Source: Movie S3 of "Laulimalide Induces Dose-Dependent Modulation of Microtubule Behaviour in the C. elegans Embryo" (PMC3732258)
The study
The authors add microtubule-binding drugs (laulimalide, paclitaxel, nocodazole) to one-cell Caenorhabditis elegans embryos and film the first mitosis to compare their acute effects. The eggshell is made permeable by perm-1 or ptr-2 RNAi (which one was used here is not stated).

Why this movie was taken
It is a reference case with a known microtubule drug, for comparison with the other drugs. A single embryo of strain MAS91 expresses GFP-beta-tubulin (green, microtubules and centrosomes) and mCherry-histone (red, chromatin). Nocodazole at 100 nM final, in egg buffer with DMSO (up to 5%), is added at time zero, at about the pronuclear migration/centring stage; earlier frames are before the drug. Spinning-disc confocal, 60x objective; stacks of 5 planes 2 µm apart, shown as maximum projections, stated interval 15 s. The printed clock, read as min:s from drug addition, runs from -00:59 to 07:08. Single panel, no scale bar. Posterior is to the right in the paper's figures; not stated for the movie.

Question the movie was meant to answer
How do the microtubules, centrosomes and chromatin of the embryo look and behave before and after the drug is added, and how does the cell cycle proceed?

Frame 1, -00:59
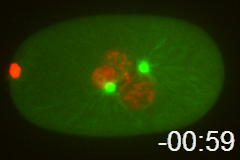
This one-cell *C. elegans* embryo is preparing its first mitosis. Sperm-derived centrosomes nucleate microtubules that bring the maternal and paternal pronuclei together, centre and rotate the complex with dynein's help, then build the spindle. These microtubules constantly grow and shrink, drawing on soluble tubulin. Nocodazole binds that tubulin and blocks its assembly, so the experiment will test which structures need continual polymerisation and whether the cell cycle proceeds without them.

Before the drug, the embryo is in prophase with its pronuclei already together. mCherry-histone shows thread-like, condensing chromosomes still confined within rounded nuclear territories, and the largest territory holds less GFP-tubulin than the cytoplasm, so its envelope is probably still a barrier. The two centrosomes, intensely loaded with GFP-tubulin, lie on opposite sides of the cluster on an oblique axis; their asters send long fibres toward the cortex, a few reaching far toward the polar-body end.

There appear to be three chromatin masses rather than two, the smallest, beside one centrosome, with more diffuse histone. The extra one may be maternal chromatin from a polar body that was not extruded or was taken back in: resorption of the second polar body is the main defect when perm-1 RNAi is too strong (PMC3173474). The projection cannot prove its origin. The compact chromatin at one tip is probably a polar body, which usually marks the anterior.

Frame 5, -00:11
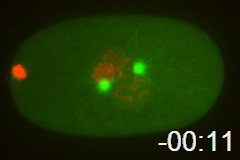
The embryo is moving from prophase toward prometaphase just before nocodazole arrives, as the large pronucleus loses its envelope barrier. Over these 48 s its diffuse mCherry-histone fades steadily to about a third of its starting excess, while its GFP-tubulin climbs from about 13% below the surrounding cytoplasm to nearly 20% above it, passing the cytoplasmic level at about -00:22. Opposite changes in the two markers are hard to explain by focus or bleaching, and fit free histone leaking out as tubulin enters through a permeable envelope. Its chromosomes have condensed into a few separate curved threads. The smallest chromatin mass keeps its diffuse histone and sharp outline, so it appears to lag.

The centrosomes hold their spacing and oblique axis, so there is no sustained rotation and no bipolar spindle yet. Individual astral fibres differ from frame to frame, consistent with rapid turnover. Long fibres also look sparser overall, but before drug addition this cannot be nocodazole; it probably reflects focus or bleaching, and it sets the baseline for judging the drug.

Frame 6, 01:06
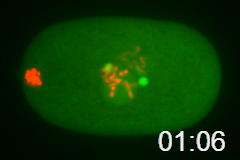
Nocodazole has probably stripped the embryo of nearly all its long microtubules within about a minute: no astral fibres are visible, and GFP-tubulin is left mainly in two smooth balls at the centrosomes. One exception remains. A short tubulin streak, about 30% brighter than the cytoplasm, runs from the centrosome farther from the polar body toward the thread-like chromosomes, probably a residual microtubule bundle. Such rapid loss fits short-lived fibres that shrink and cannot regrow once free tubulin is bound. The brighter cytoplasm may include released subunits, but a display change contributes.

The cell cycle continues. The lagging chromatin mass has lost its diffuse histone and resolved into short, bright rods, so its envelope has probably opened too; the other chromosomes remain as thin threads. GFP-tubulin fills a rounded domain nearly as large as the former large pronucleus and about 30% above the cytoplasm, enclosing most of the rods. Soluble tubulin therefore seems to concentrate in the nuclear space, as reported in other worm embryos after depolymerisation (PMC11222656). The chromosomes remain scattered, with no spindle gathering them.

The centrosome axis has reversed its tilt and the chromatin groups have swapped sides, but centrosome spacing is nearly unchanged. The whole embryo probably rolled during drug addition, so this is not evidence of active centrosome rotation. It is also about 8% shorter than before the drug and only about 3% narrower, so the medium change may have stressed it.

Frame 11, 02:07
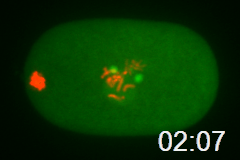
The embryo cannot build a spindle, and its two centrosomes are slowly drawing together. Their projected spacing falls by about 30% over this minute, in a steady approach from both sides, while the embryo shortens by only about 3%. Astral microtubules normally let cortical dynein pull the centrosomes outward. With no long fibres regrowing, that pull is probably lost, leaving the centrosomes to follow the shrinking nuclear remnant and chromatin. A tilt in depth could account for part of the approach.

The last tubulin streak, between the farther centrosome and the thread-like chromosomes, has shortened to a faint stub, so even the most resistant visible bundle is being lost. The centrosomes also look smaller and dimmer, especially the one farther from the polar body, so residual tubulin may be leaving them, though focus and bleaching could contribute.

Chromosomes keep drifting and reorienting individually, and one rod lies well apart from the rest. The fine-threaded group has gathered into a tighter tuft, probably through continued condensation or envelope collapse. Nothing lines up between the centrosomes. The rounded tubulin domain has not dispersed: its area shrinks by about a fifth and it remains roughly 20% brighter than the cytoplasm, so the nuclear space is probably collapsing while still holding tubulin.

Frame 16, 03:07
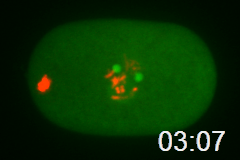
The embryo remains in a mitotic state without a spindle, and its chromosomes keep compacting where they lie. Several histone-marked threads have become shorter, thicker bars, and two small parallel bars now sit side by side. These could be sister chromatids or two chromosomes seen nearly end-on. Condensation evidently continues without long microtubules, but no metaphase plate forms and no chromatids visibly separate. In untreated embryos, anaphase begins about three minutes after envelope breakdown (PMC2991249), so a checkpoint delay is possible but not yet shown.

The rounded tubulin domain persists at about 20% above the cytoplasm, smaller than a minute ago, with several bars along its edge. Free tubulin is probably held in a nuclear remnant, since worm envelopes break down only partially at this stage. The fine-threaded chromosomes stay apart outside it, and the tubulin stub that pointed toward them is gone.

Centrosome approach has slowed to roughly 10%, as the embryo shortens 2–3%. Both centrosomes are now similarly bright, suggesting that focus explained much of their earlier dimming and that their tubulin core resists the drug.

The polar-body chromatin now lies farther inside the tip of the cytoplasm than a minute ago, by about a third of its own width. Further rolling or retraction of the tip could place it there; so could a polar body that sits within the cytoplasm rather than outside it.

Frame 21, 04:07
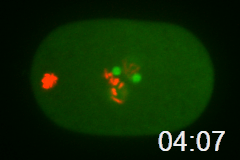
The embryo still holds its chromosomes condensed with no spindle, and they are packing closer together without aligning. The outlying bars have moved inward until most form an irregular chain of short, thick rods, while the rounded tubulin domain beside them has contracted by about a tenth. Shrinkage of the nuclear remnant may carry them in, though rotation in depth could contribute. The two parallel bars merged into one within about 12 s, so their earlier spacing was not chromatid separation.

A second tubulin domain is now visible around the fine-threaded group. It appears in a single frame, at 03:43, when the cytoplasm dims by about 14%, the first domain brightens and the nearer centrosome sharpens. This is most simply a change of focal depth that brought it into view, not tubulin arriving at that moment. Its presence still suggests that soluble tubulin concentrates around both chromatin territories, as reported in other worm embryos when microtubules are blocked (PMC11222656); no fibres are visible in either.

The centrosomes remain compact and bright as their spacing falls another 10% or so, against about 2% embryo shortening. With no decondensation or cleavage furrow, a checkpoint delay becomes more plausible; absent chromatid separation alone would not show it, since there is no spindle to pull.

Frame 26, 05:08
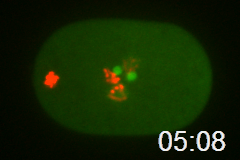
The embryo remains spindle-less more than five minutes after the drug, and its centrosomes are closing in faster. Their spacing falls by nearly 30% against 2–3% embryo shortening, mostly because the centrosome farther from the polar body moves inward. This fits lost cortical pulling, but what draws them together is unclear: residual short microtubules with motors, actomyosin flow or tilt in depth are all possible.

The chromosomes rearrange without aligning. Their chain breaks into a compact cluster beside the nearer centrosome and a separate group around the tubulin haze. Several rods there now appear as round dots, probably turned end-on, while the bar at the haze's far edge has become a thin arc, perhaps still attached to nuclear-envelope remnant. The steady packing inferred earlier has therefore not continued.

The fine-threaded group looks fuzzier, but focus or bleaching could explain this. The bright rods stay condensed and no furrow appears, so mitotic exit is not evident and a delay remains plausible.

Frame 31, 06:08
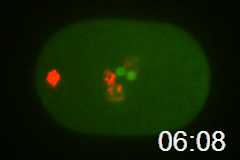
The embryo is still without a spindle, and its two centrosomes are almost touching. Their spacing falls by about 20%, most of it in the first 35 s before the approach levels off, while the embryo shortens by about 2%. This time the centrosome nearer the polar body does most of the moving, and the axis angle barely changes. Either centrosome can therefore approach the other, which fits a lost outward pull better than one side drawing both in. Tilt in depth remains possible.

The centrosomes stay round and compact. In other worm embryos, cortical pulling helps tear centrosomes apart at mitotic exit (PMC5829501), so their persistence here does not date the cell cycle.

The chromosomes keep reorienting in place. The dots by the tubulin domain look like short rods again, supporting the end-on reading, and the far arc persists. The cluster beside the nearer centrosome stays condensed; it looks dimmer, but the histone background drops in the same frame, so this is a display change rather than decondensation. Untreated embryos would usually be past anaphase onset by now; with chromosomes still discrete and no furrow, delayed mitotic exit looks more likely.

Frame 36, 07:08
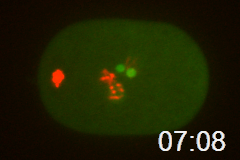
The embryo still holds condensed chromosomes without a spindle seven minutes after nocodazole, and its centrosomes have stopped approaching. Their spacing is unchanged, at little more than one centrosome diameter, while the embryo shortens by about 2%. They have probably come into contact, though they remain two distinct bodies. The pair drifts slightly away from the brighter chromosomes, so no sustained link appears to hold these together.

The chromosomes keep rearranging locally. Several now form a ring of discrete dots around the tubulin domain, which is still contracting and still clearly brighter than the cytoplasm. The far arc has become a shorter, thicker bar, as expected from condensed rods turning or compacting. The cluster near the centrosome remains compact, though a raised histone display may exaggerate its brightness. The fine-threaded group is fainter, probably through focus or bleaching.

The large pronucleus began to lose its barrier about seven minutes ago. Worm embryos treated with nocodazole roughly double the interval from envelope breakdown to anaphase, normally about three minutes (PMC2991249). A checkpoint-delayed exit therefore remains the likeliest reading, with no furrow or re-forming nuclei, but the movie ends before exit, so the delay's length is unknown.

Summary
The embryo uses dynamic microtubules to position its centrosomes and build a spindle, and nocodazole blocks their growth by binding free tubulin. Before the drug (-00:59), it was in prophase: two centrosomes sent out astral fibres beside condensing chromatin, apparently in three masses rather than two. By -00:11 the large pronucleus was losing diffuse histone and admitting tubulin, so envelope breakdown began without the drug.

By 01:06 no astral fibres remained, yet GFP-tubulin persisted as two compact centrosomal balls and one short streak toward the thread-like chromosomes, which was gone by 02:31. Chromosomes continued condensing into short rods but never aligned. From 01:06 to 07:08 centrosome spacing fell by about 70%, levelling off near contact at about 06:00, while the embryo shortened by roughly 13%, after an 8% loss across drug addition. Loss of outward cortical pulling probably permitted the approach. A tubulin domain 20–40% brighter than the cytoplasm persisted beside the chromosomes and roughly halved in area, probably a collapsing nuclear remnant. The polar-body chromatin ended about one body-width inside the cytoplasmic tip. At 07:08 the bright chromosomes were still condensed, with no furrow or re-formed nuclei, so delayed mitotic exit is likely, though its length is unknown.

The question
Partly answered. The before/after contrast is clear: asters are present at -00:59 and absent at 01:06, and no spindle forms through 07:08. Centrosomes remain as two bodies but converge (01:06 to about 06:00), and chromosomes condense without congressing or visibly separating. In the companion DMSO control (Movie S1) asters persist, a metaphase plate forms, chromosomes separate by about 05:26 and a furrow follows, so solvent and handling alone do not explain the loss. Each condition shown is one embryo.

The cell cycle is less clear. Condensation continues after the drug, and discrete chromosomes at 05:08 and 07:08 suggest a prolonged mitotic state. Other work finds that nocodazole only about doubles the roughly three minutes from envelope breakdown to anaphase (PMC2991249), so this movie ends near the expected exit. Without an envelope or cell-cycle marker, it cannot establish checkpoint arrest or measure its duration.

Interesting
1. Centrosomes converge without visible astral microtubules, as they also do in the 100 nM laulimalide embryo (Movie S4). Short residual microtubules with motors, actomyosin flow or a shrinking nuclear remnant could draw them together. I am confident that their projected spacing falls, but unsure of the force; tilt may contribute. Measure distances in 3D and compare dynein depletion with actin inhibition.

2. A tubulin domain lingers around chromatin (01:06 to 07:08). The nuclear space may retain or concentrate soluble tubulin behind envelope remnants, as in other worm embryos after depolymerisation (PMC11222656). I am confident of the enrichment, not its cause; a second domain that appears at 03:43 probably came into focus then. Image a lamin or nucleoporin marker, use an inert fluorescent protein as a volume control, and measure tubulin exchange by photobleaching.

3. The embryo loses about 20% of its length overall while its width barely changes, whereas the DMSO control shows no net shortening and the laulimalide embryo (Movie S4) about 4%. Osmotic water loss, cortical contraction or pressure from mounting could do this, and any of them could affect centrosome spacing. I am confident of the shortening, not the cause; permeability may differ between embryos. Compare osmotically adjusted buffers over several embryos, measuring volume with a membrane marker.

